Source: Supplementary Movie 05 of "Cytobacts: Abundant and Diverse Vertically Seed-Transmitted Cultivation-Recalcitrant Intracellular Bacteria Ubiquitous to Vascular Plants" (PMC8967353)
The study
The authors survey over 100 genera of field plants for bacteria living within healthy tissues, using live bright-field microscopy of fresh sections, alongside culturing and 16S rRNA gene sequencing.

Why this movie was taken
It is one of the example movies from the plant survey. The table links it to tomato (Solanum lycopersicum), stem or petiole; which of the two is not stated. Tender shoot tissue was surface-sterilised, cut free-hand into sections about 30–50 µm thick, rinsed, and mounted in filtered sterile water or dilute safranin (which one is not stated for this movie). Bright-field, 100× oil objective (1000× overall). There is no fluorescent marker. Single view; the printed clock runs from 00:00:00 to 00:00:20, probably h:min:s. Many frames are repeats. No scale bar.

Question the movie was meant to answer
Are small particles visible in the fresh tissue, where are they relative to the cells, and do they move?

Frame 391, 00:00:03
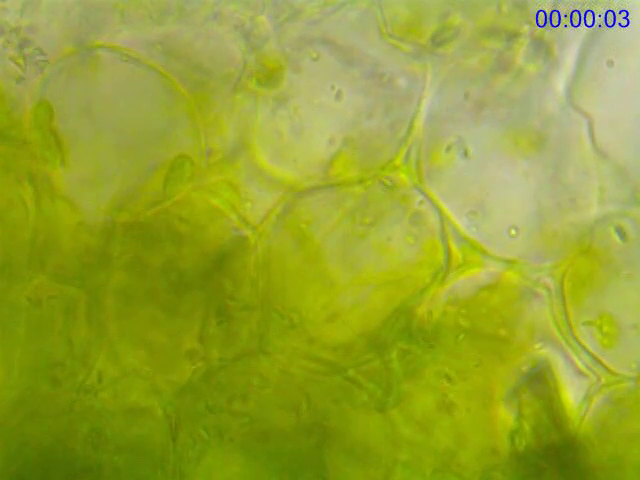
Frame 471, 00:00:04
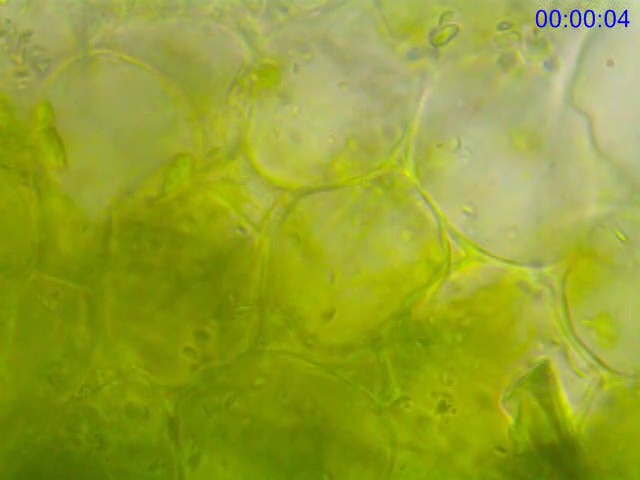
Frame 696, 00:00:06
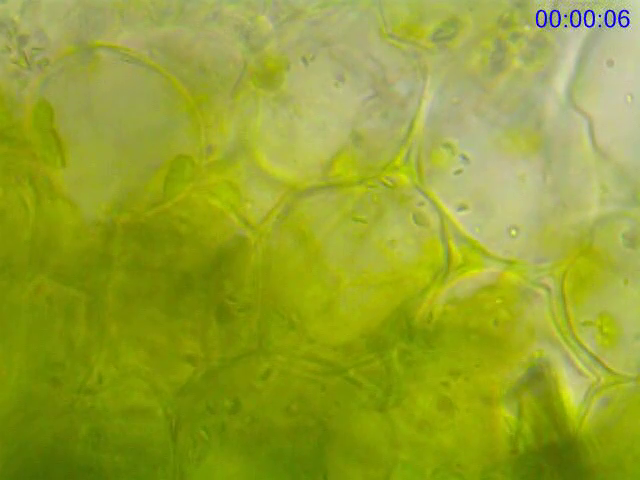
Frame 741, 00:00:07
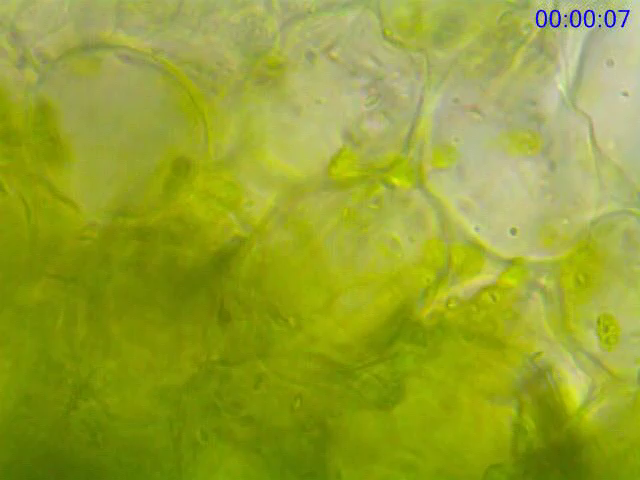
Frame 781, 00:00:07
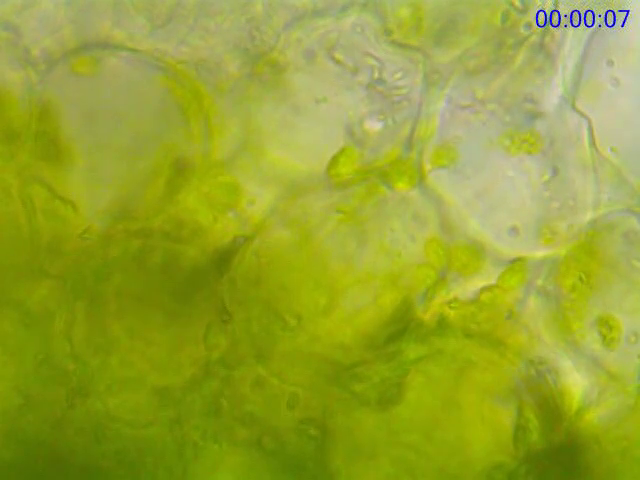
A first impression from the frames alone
A short rod stays fixed end-on to one chloroplast for most of the movie. Seen in frames: a rod lies crosswise at the same edge at 00:00:03-00:00:06 and from about 00:00:15 to the end, fading only at other focal depths, while loose particles nearby turn within a second. From about frame 1723 its outer end seems to broaden into a small dark knob or crossbar. Established knowledge: chloroplasts can extend stroma-filled tubules, and bacteria can adhere by one pole. Inference: it could be a chloroplast projection (perhaps with a particle at its tip), a pole-attached bacterium, an adhering mitochondrion or an attached fragment. A bacterium docked on a chloroplast would place it inside the protoplast or in a cut, exposed one, which bears directly on the study's question. Its identity is unknown.

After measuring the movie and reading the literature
A rod that stays beside one chloroplast
In a tomato tissue section, one tiny rod lies at the same place and nearly the same angle beside one chloroplast whenever it is in focus, while a similar rod nearby drifts and turns; the clip cannot show whether it touches the chloroplast, is part of it, or is a bacterium.

Chloroplasts can carry short colourless extensions, and small particles can lodge against them. In this tomato section one rod lies crosswise at the wall-facing edge of one isolated chloroplast. Three things matter: is it there, does it stay, and what is it?

What cannot be tested comes first. The clip has no z-stack, stromal marker, DNA label or mitochondrial dye, so contact and identity remain open.

The rod is there. It is dark at frames 385-417 and 689-705, pale at 433-657, and dark again from about 1561 to the end. A blurred spot marks the place from about frame 257. It is visible in just over half of the 2011 frames; between about 745 and 1440 it cannot be followed, so its persistence there is inferred.

It stays, as far as can be seen. On two of two later focus visits it is back within 2-3 pixels, at angles between about -2 and 11 degrees until frame 1900. The last block gives 23 degrees, but a shadow contaminates it. Over the last 4 seconds its position varies by 0.4 pixel or less (SD), about twice the chloroplast in y. A free rod drifted about 5 pixels in each direction and turned about 90 degrees in 1.1 seconds, so loose rods are detected as moving.

"Fixed to the chloroplast" is not established. The rod's small movements correlate weakly with the chloroplast's (0.28 and 0.49), and it is no steadier relative to the chloroplast than to the wall. Rod and chloroplast also focus best at different settings. Both results allow a rod merely held nearby.

Identity is open. Its size, 11-14 by about 5 pixels, matches one measured free rod, and both reverse contrast with focus. That slightly favours a stuck particle. From about frame 1733 the outer end is darkest and a thin neck seems to reach the chloroplast, which suits a short stromal protrusion, whose reported widths and nodules are compatible. Refocusing and compression could also make that shape.

No fixed rod was found in 0 of 4 testable movies (Videos 6-9), but the survey was crude; Video 4 was not testable. The source passages, Figure 1 and Supplementary Figure 1 do not show it. The nearest opened paper reports stained bacteria around plastids. What remains is one rod at one chloroplast: real, probably ordinary, unidentified.

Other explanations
1) Short stroma-filled chloroplast protrusion, about 37%. For: one end at the chloroplast rim on 3 of 3 focus visits, olive neck, steady angle; reported stromule diameters of 0.35-1 um fit the inferred width, and nodules along or at the end are described (PMC4739594). Against: contrast like the free rods; no extension, retraction or bending seen; weak co-motion with the chloroplast; no stromal marker.
2) Overlap in projection, a rod held by the wall-side cytoplasm or a membrane and not touching the chloroplast, about 16%. For: rod and chloroplast reach best focus at different settings (chloroplast sharp at 1-330 and 741, rod at 385-417 and 689-697), and the rod is as steady relative to the wall as to the chloroplast. Against: a thick chloroplast can carry a rod on one face, and the end is at the rim each time.
3) Compression or refocusing artefact making the whole rod, about 2%: it returns at the same place and similar angle on separate focus visits. The knob alone could well be such an artefact.

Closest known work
Nearest opened: PMC7912260 (passages), earlier paper on plant cell cultures: FISH bacteria in the cytoplasm, with a significant share around plastids, mitochondria, vacuoles and nuclei. Same: bacteria reported beside plastids. Differs: stained cultures, no rod followed over time. What is left as new is only one rod keeping place at one tomato chloroplast, unidentified.
PMC4739594 (passages): stromules 0.35-1 um wide, with nodules along or at the end. Differs: isolated Nicotiana chloroplasts with a fluorescent stromal marker.
PMC5098225 (passages): chloroplast protrusions by DIC and TEM in Ranunculus, up to 42.9% of chloroplasts in afternoon samples. Differs: fixed tissue, other species.
PMC4038436 and PMC4455319: search openings only, not opened; bacteria-like particles in banana.

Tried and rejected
Principal-axis angle and column tracing jumped to the shadow below the rod; their 15-28 deg swings are not taken as wobble. The first rod fit hit its position bound (x = 586.0), so its rod positions and lengths are discarded. The refit uses looser bounds, but its chloroplast-edge term hit its lower bound (590.0) in 5 of 7 mean images, so it gives no contact distance. Swivelling is neither shown nor excluded: per-frame angle SD is 1-7 deg in all blocks, against 3.6-10.6 deg with grafted noise in the earlier fit, not repeated for the refit. The free-rod control came from the earlier fit too, with wider limits. Colour contrast varied with the background and separated nothing. Fixed-template score at zero shift drops late, with a 2-3 px shift. Only every fourth frame was available. Four searches found no paper with this exact case.

